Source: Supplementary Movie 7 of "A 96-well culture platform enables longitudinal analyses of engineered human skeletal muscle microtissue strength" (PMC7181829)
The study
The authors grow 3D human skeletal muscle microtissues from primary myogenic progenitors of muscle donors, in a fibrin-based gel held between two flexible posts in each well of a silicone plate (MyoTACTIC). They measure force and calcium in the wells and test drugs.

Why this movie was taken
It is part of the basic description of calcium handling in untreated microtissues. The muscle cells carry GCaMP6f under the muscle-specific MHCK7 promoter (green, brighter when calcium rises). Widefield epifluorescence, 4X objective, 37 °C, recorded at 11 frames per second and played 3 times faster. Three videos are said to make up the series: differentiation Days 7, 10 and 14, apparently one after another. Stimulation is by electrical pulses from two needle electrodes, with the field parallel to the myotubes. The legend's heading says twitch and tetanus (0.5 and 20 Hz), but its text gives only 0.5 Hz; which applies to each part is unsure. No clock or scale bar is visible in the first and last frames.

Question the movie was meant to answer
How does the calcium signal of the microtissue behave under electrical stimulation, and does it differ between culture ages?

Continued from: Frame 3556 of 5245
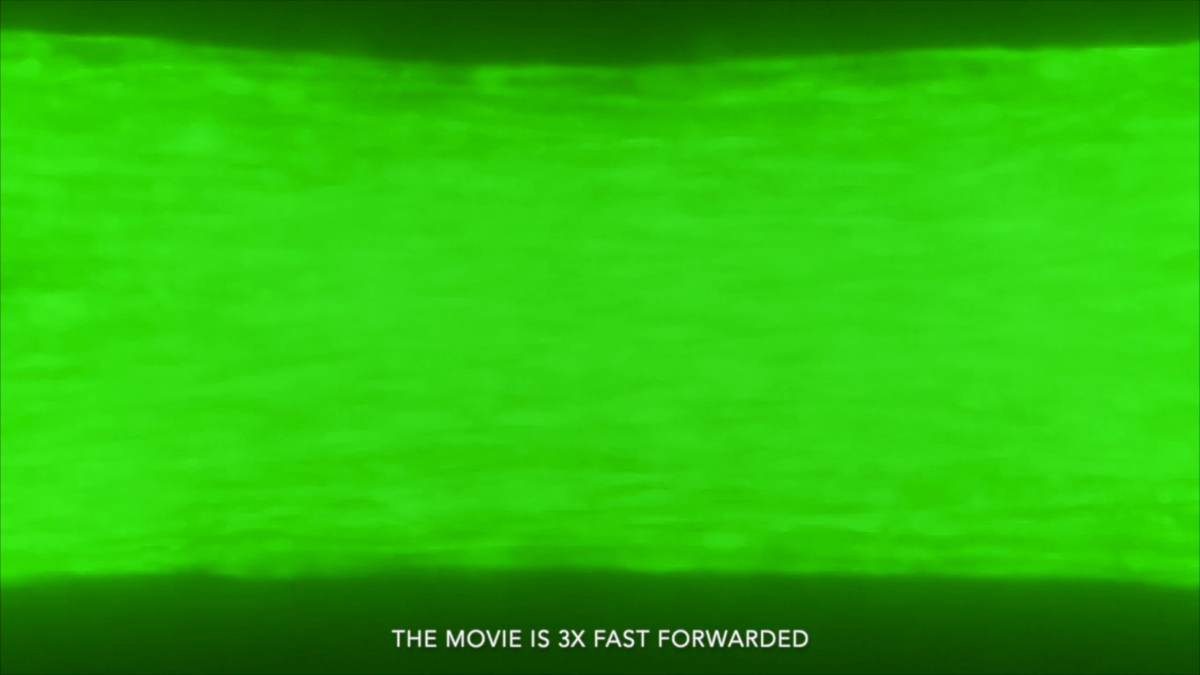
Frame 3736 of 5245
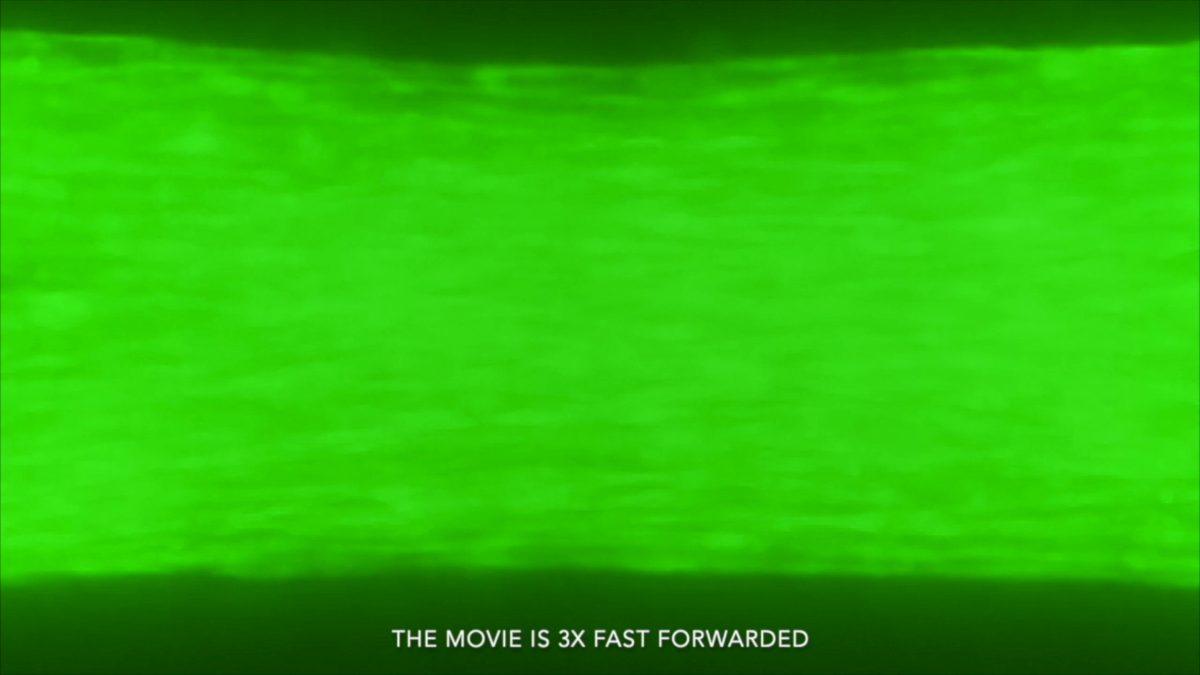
The Day 10 myotubes clear their second calcium release, rest, and release together a third time, so the sarcoplasmic reticulum refills well enough to repeat the response. GCaMP6f holds its plateau, then drops by nearly its whole rise in about 1.5 s, as RyR1 release stops and SERCA removes the bulk of the calcium. The rest that follows is not the original rest: the band stays about 45% brighter than before the first train, so cytosolic calcium probably remains raised in many fibres. After the rest, the signal jumps to near its former brightness and has now eased only slightly, with fibres a little more distinct. That could be early clearance, sagging release or depletion.

The tissue lengthens by about 1% during the fall and shortens with the new rise. The band is wider when bright because the fibres themselves move outward as they shorten, not only because of glow.

At rest, a lengthwise myotube brightens along more of its length just before the third rise. A short segment near one end flares and fades on its own; during the evoked response the whole band is bright, so whether that cell also responds cannot be told.

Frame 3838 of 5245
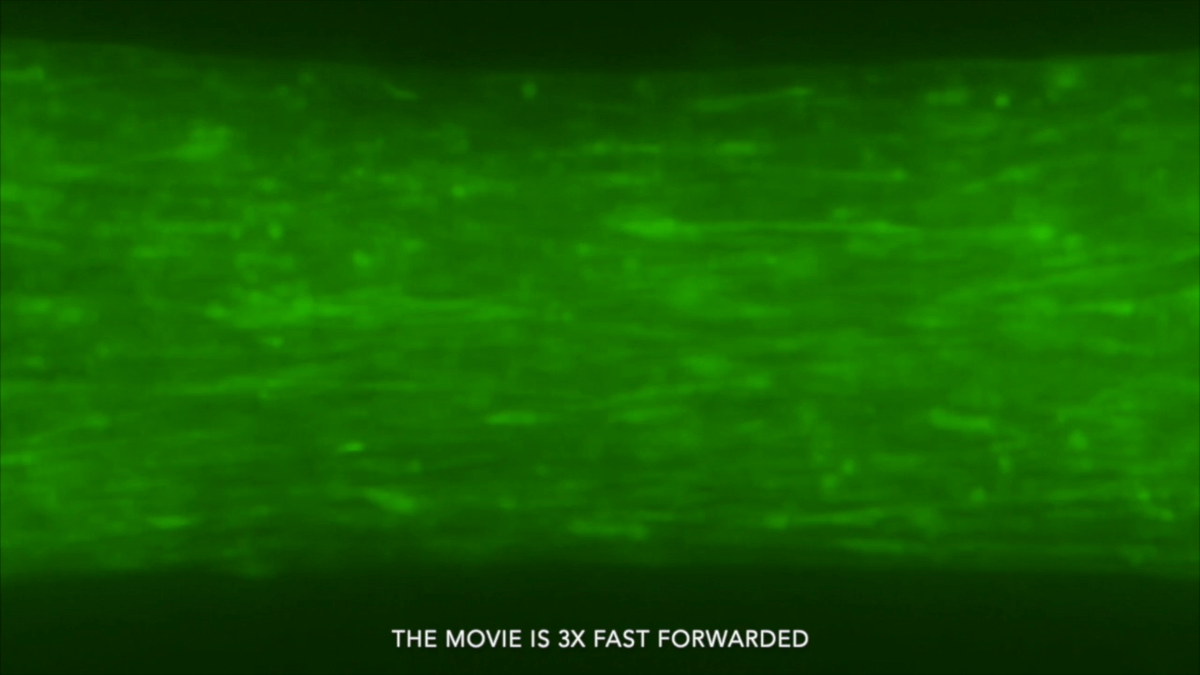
The Day 10 myotubes clear their third calcium release and return to a raised rest. The slight easing seen earlier continues, then GCaMP6f loses most of its brightness along the whole band within about half a second, so the easing was probably late-plateau sag or the start of clearance. The abrupt fall suggests that RyR1 release stops in nearly all myotubes together while SERCA keeps pumping. The tissue lengthens by about 0.7% in the same period, so the fibres relax as their calcium falls.

No tissue-wide release appears in the later views. This rest has lasted about 3.5 s, and calcium levels off well above where it stood before the first train.

Spontaneous release is again visible: a lengthwise fibre lights up, dims and returns, a nearby round cell flashes once, and another straight myotube stays bright through several views, perhaps with prolonged or repeated release. Such flicker is more frequent than before the trains. Single cells thus remain excitable without synchronising their neighbours.

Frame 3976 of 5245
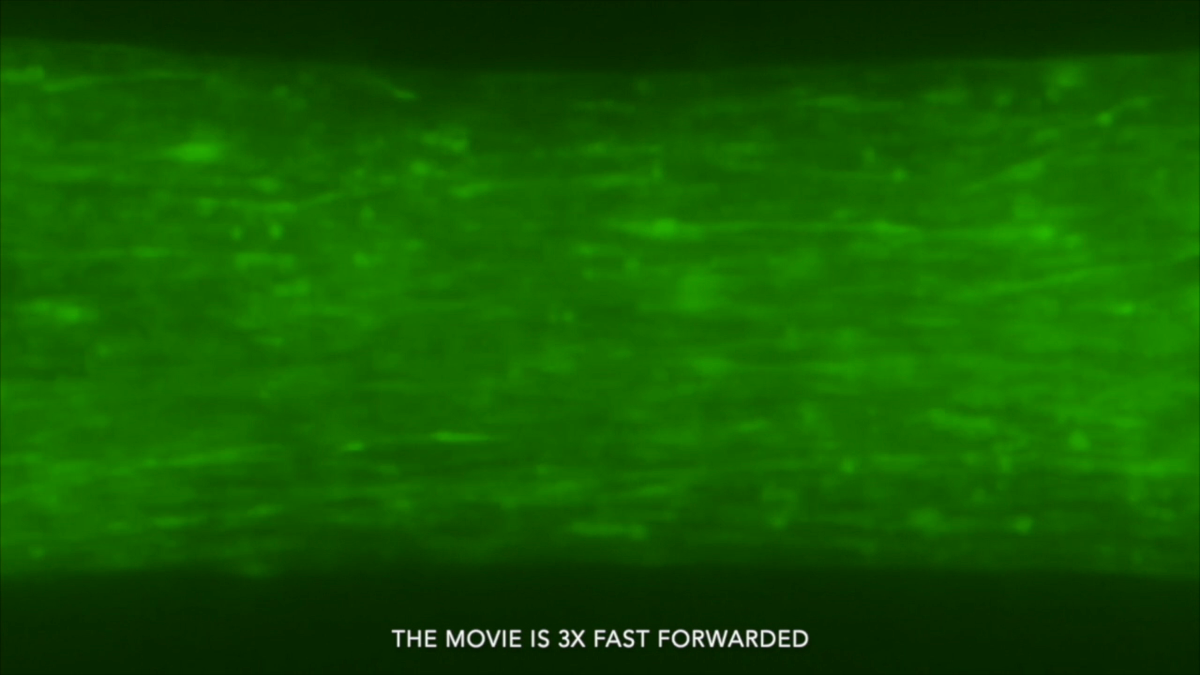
The Day 10 myotubes release calcium together a fourth time and clear it. GCaMP6f jumps from a raised rest to near-uniform brightness, stays raised for about 3.9 s, eases slightly as fibres regain contrast, then falls most of the way in about half a second. The easing recalls the third response and may be late sag in release. The displayed peak steps down slightly with each train, and a signal near its ceiling could hide a larger loss. The tissue still shortens by about 0.8%, within the range of the earlier Day 10 trains, so any fatigue is not yet clear in the contraction. Stores evidently refill between trains, although resting calcium stays above its starting level.

Just after the fall, the lengthwise myotube that was bright before the response is indistinct; it then lights up again and is now dim. The straight myotube I described as staying bright also fades from view after the response and returns, so repeated spontaneous release fits better than a fixed high reporter level. Their brief silence could reflect refractoriness, partly refilled stores or masking by residual calcium signal in neighbours.

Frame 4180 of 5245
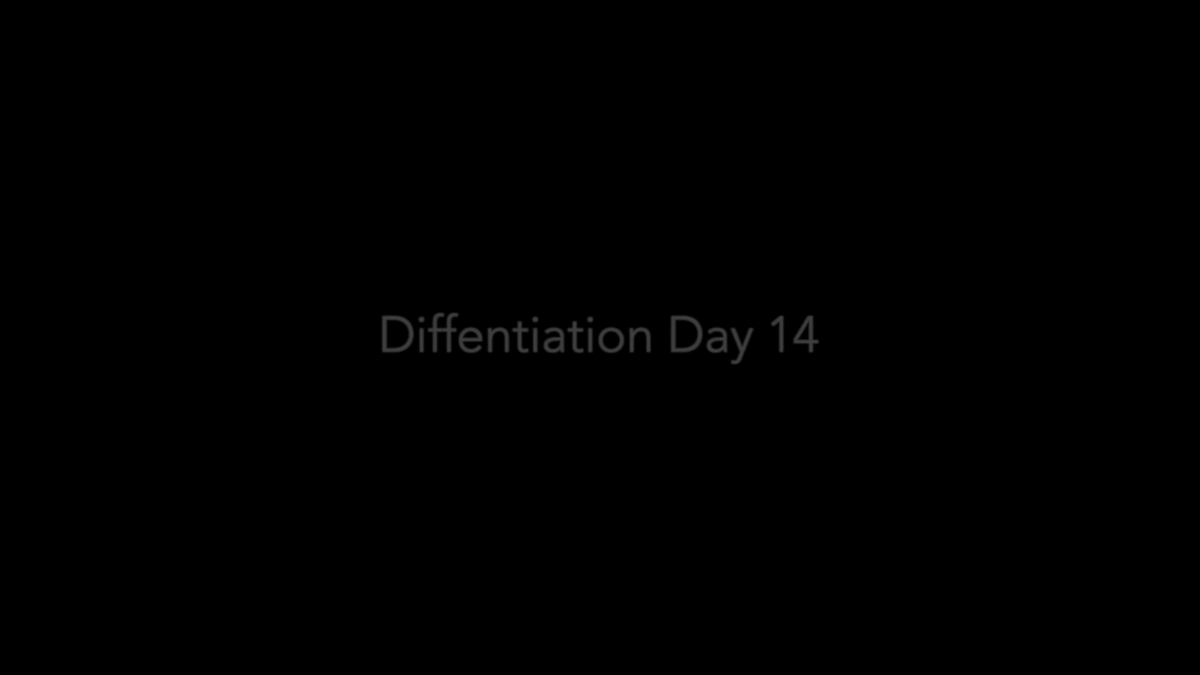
The Day 10 myotubes release calcium together a fifth time and clear it, matching the five trains at Day 7. GCaMP6f returns to near its former uniform level, stays raised for about 4 s, then falls over about 2.5 s, slowing as it goes. This again fits RyR1 release stopping together and SERCA clearing the bulk, with a tail of buffered calcium. At the end of the recording the band is still about 30% brighter than before the first train, so recovery is incomplete. The displayed peak is slightly lower than the first, and a reporter near its ceiling could hide more fatigue, but the tissue still shortens by about 0.9%, as much as at the start.

Afterwards, a round cell near one edge flashes, dims, flashes and dims, while the straight myotube is muted during early recovery and brightens later. A nearby short fibre stays steadily bright, which points to sustained calcium or high reporter content.

The title now announces Day 14, but no tissue is visible, so the age comparison must wait.

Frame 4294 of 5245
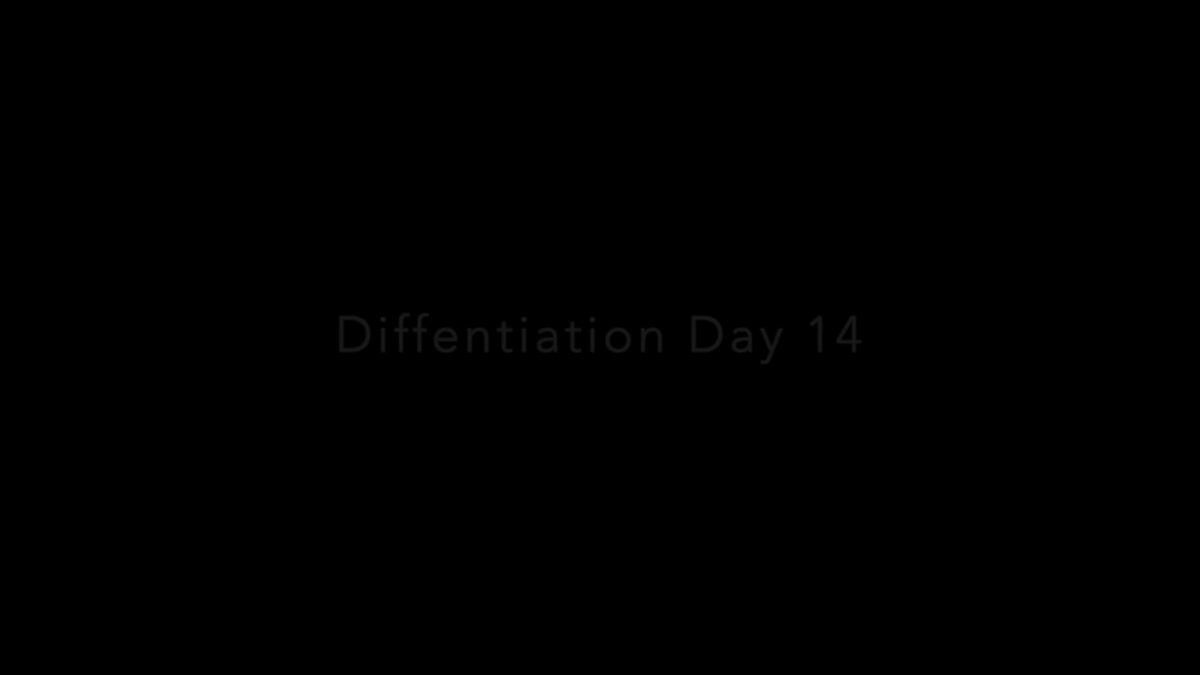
No muscle tissue is visible over this interval, only the Day 14 title appearing and fading, so these frames say nothing about calcium. The darkness is an edit between recordings, not silent myotubes.

The Day 14 tissue will be informative on three points. In other cultured myotubes, longer differentiation generally brings more Cav1.1, RyR1 and SERCA and better-organised contact between the surface membrane and the sarcoplasmic reticulum. If that continues here, the evoked GCaMP6f rise should stay tissue-wide and clear promptly, and spontaneous release in single fibres and round cells may become rarer. If myotubes are instead deteriorating or being lost by two weeks, the response could be weaker, patchier or slower to clear. Absolute brightness will be a poor guide, because reporter content, tissue thickness and exposure may differ between ages; the change from each tissue's own rest is the safer comparison.

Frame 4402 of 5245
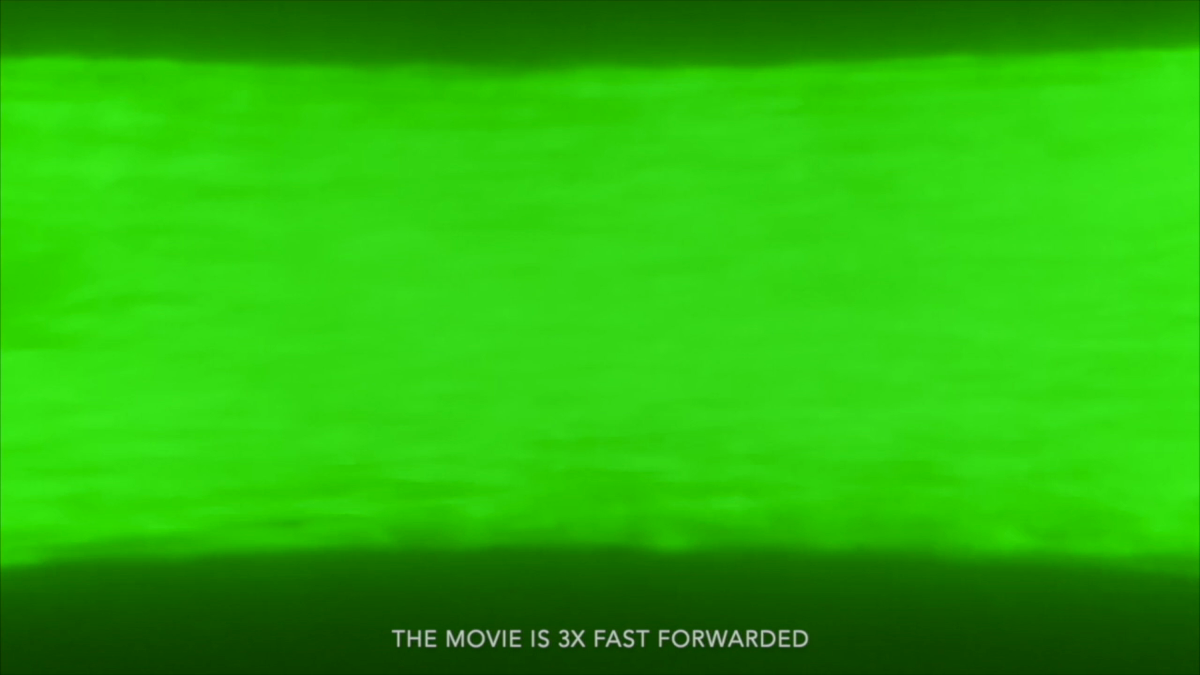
The Day 14 myotubes rest with even calcium, then release it together along the whole visible band as the first 20 Hz train begins. GCaMP6f jumps from rest to near-uniform brightness within half a second, so RyR1 has probably opened in nearly all aligned myotubes after field depolarisation. This argues against the weak or patchy response I would expect from widespread myotube loss. Clearance has not been seen yet.

The tissue contracts strongly from the start: within that half second its fibres draw together along the axis by more than 1% and spread sideways by about 4%, already more shortening than at Day 7 or Day 10. Calcium release is thus coupled to more effective contraction in this older tissue, presumably through better-organised sarcomeres. In iPSC-derived human myocytes, likewise, only a minority contract mildly at one week while all contract strongly when mature [PMC5756430].

Before the release, several round cells brighten and dim at different moments, while a short segment with a rounded end stays bright throughout, suggesting sustained calcium or high reporter content. No long myotube clearly fires on its own over a rest as long as those before stimulation at Days 7 and 10, where several did, which fits quieter fibres.

Fibre contrast almost vanishes at the peak, so a signal near its ceiling prevents ranking the ages by calcium amplitude.

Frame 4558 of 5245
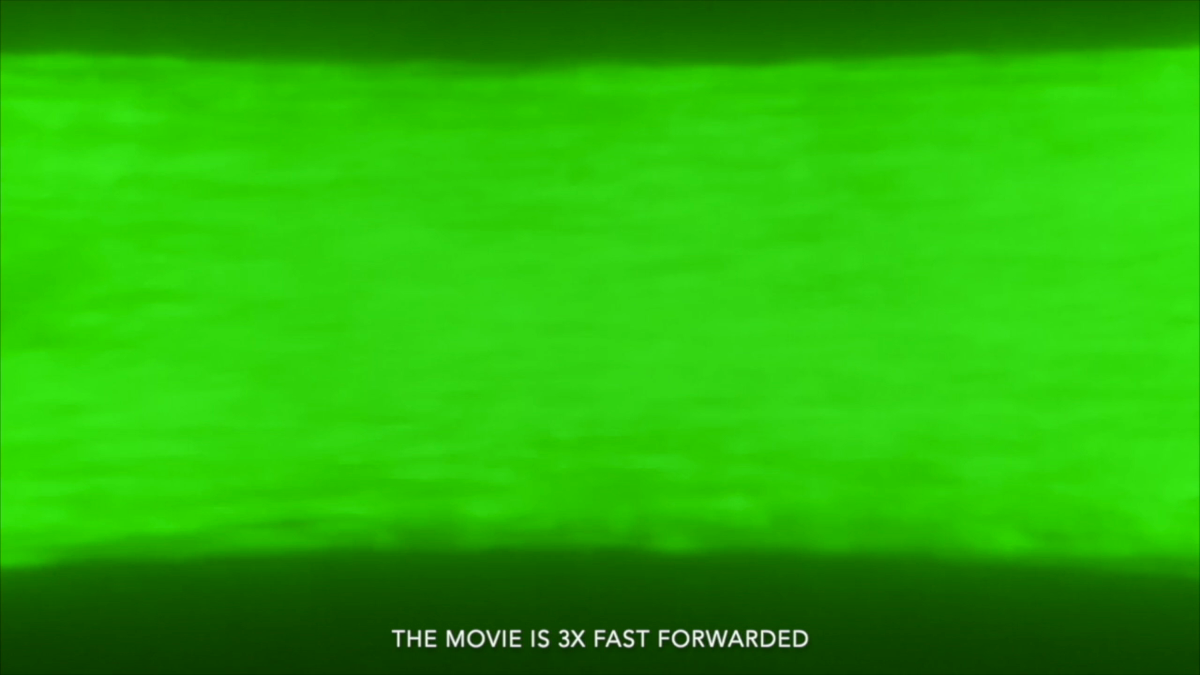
The Day 14 myotubes complete one tissue-wide calcium release, clear most of it and release again, so two-week fibres can refill and reuse their stores. GCaMP6f climbs slightly further, stays raised for about 3.8 s, then loses most of its brightness in about half a second and fades more slowly. SERCA again probably removes the bulk, with buffered calcium making the tail. The second rise nearly matches the first, but patches in mid-band look clipped at the peak, so amplitude remains hidden.

The fibres lengthen by more than 3% as calcium falls, several times the movement at Day 10. Neither calcium nor length returns fully: between trains the band is about a fifth brighter than before stimulation and its fibres remain about 1% shorter. Residual calcium probably keeps some cross-bridges active, although slow elastic or viscous recoil of the gel could also hold the tissue short.

During recovery, myotubes along one edge and a cluster near the other stay brighter than their neighbours, suggesting slower clearance or more reporter. One round cell stays bright throughout the rest.

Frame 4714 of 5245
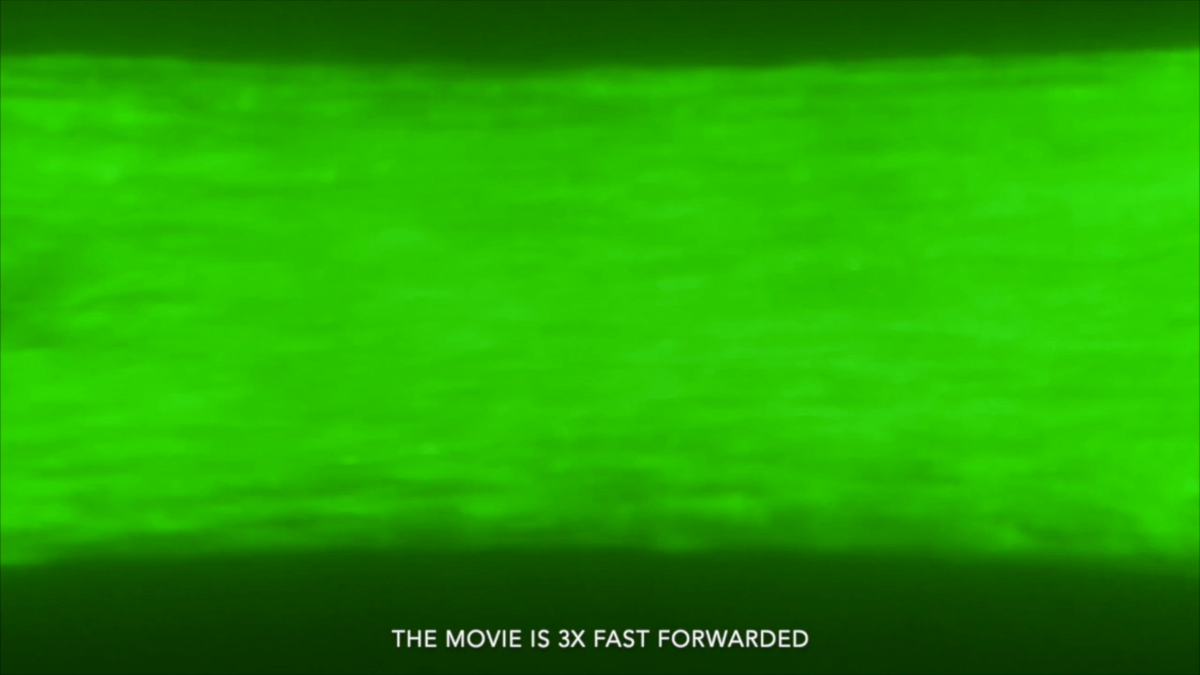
The Day 14 myotubes finish a second tissue-wide calcium release, partly recover and begin a third. GCaMP6f climbs to near its ceiling, stays raised for about 4 s, then loses most of its brightness in half a second and fades more slowly. RyR1 release probably stops in nearly all fibres together, and SERCA refills the stores quickly enough for another release. The third rise is caught part-way up, so its lower level says nothing about its strength.

The tissue relaxes by about 3% with the fall in calcium, yet it settles at a higher and shorter rest than before: about 40% brighter than before stimulation, with fibres nearly 2% shorter. Clearance between trains is therefore increasingly incomplete, and the tissue holds some tension.

At rest, a bright round cell and a few short fibres persist, and faint lengthwise strands flicker, but no long myotube fires as distinctly as at Days 7 and 10. This again hints at quieter fibres.

The three trains begin about 8 s apart, close to the spacing at Day 10, so the tissues receive a similar protocol.

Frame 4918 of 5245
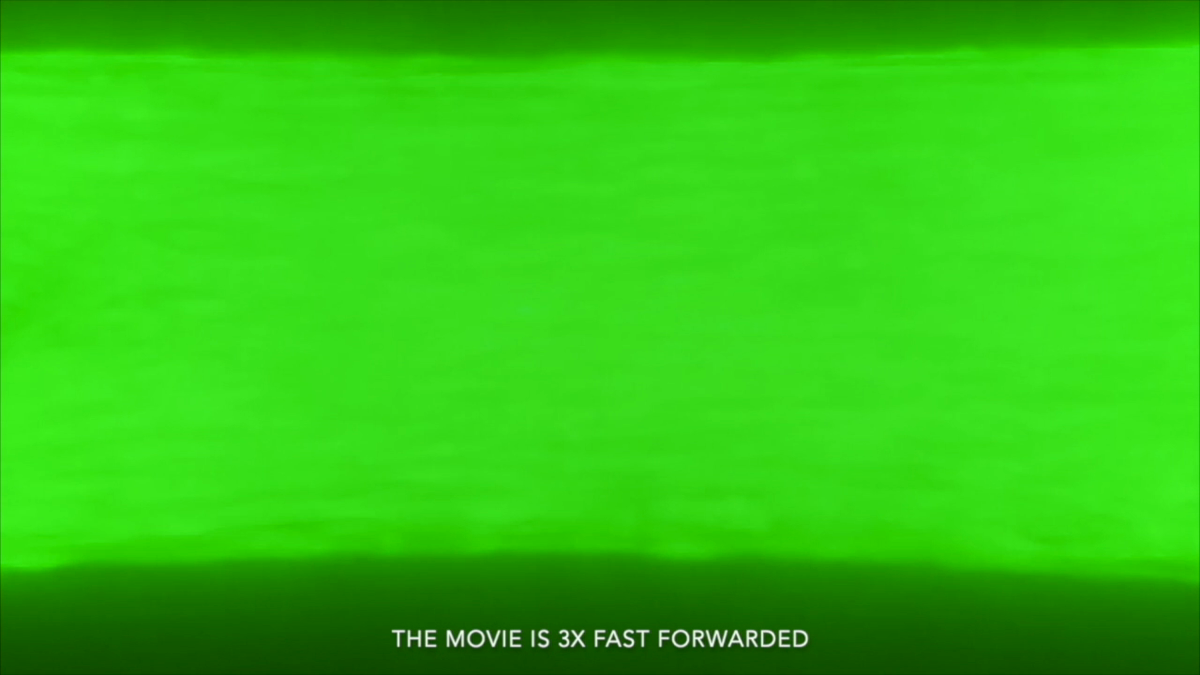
The Day 14 myotubes complete their third tissue-wide calcium release, clear most of it and begin a fourth. GCaMP6f climbs to near its ceiling, so the lower start was not a weaker response. It eases, drops sharply and fades more slowly to the same raised rest as before, then returns to full brightness within about a second. The tissue relaxes by about 3.5% as calcium falls and shortens again with the fourth rise. SERCA evidently refills the stores, and the undiminished shortening argues against fatigue so far, though the ceiling hides small changes in calcium.

At rest, a slender oblique fibre near one edge lights up as a beaded streak, then vanishes. A round cell elsewhere flashes once. Spontaneous release therefore persists at Day 14, although such long-fibre events remain rarer than at Day 10.

The fourth train starts a little over 9 s after the third, later than the 8 s spacing so far, so the trains are perhaps triggered by hand. The longer rest does not bring calcium back to its starting level, which suggests that it has settled at a new, higher resting level rather than simply needing another second or two.

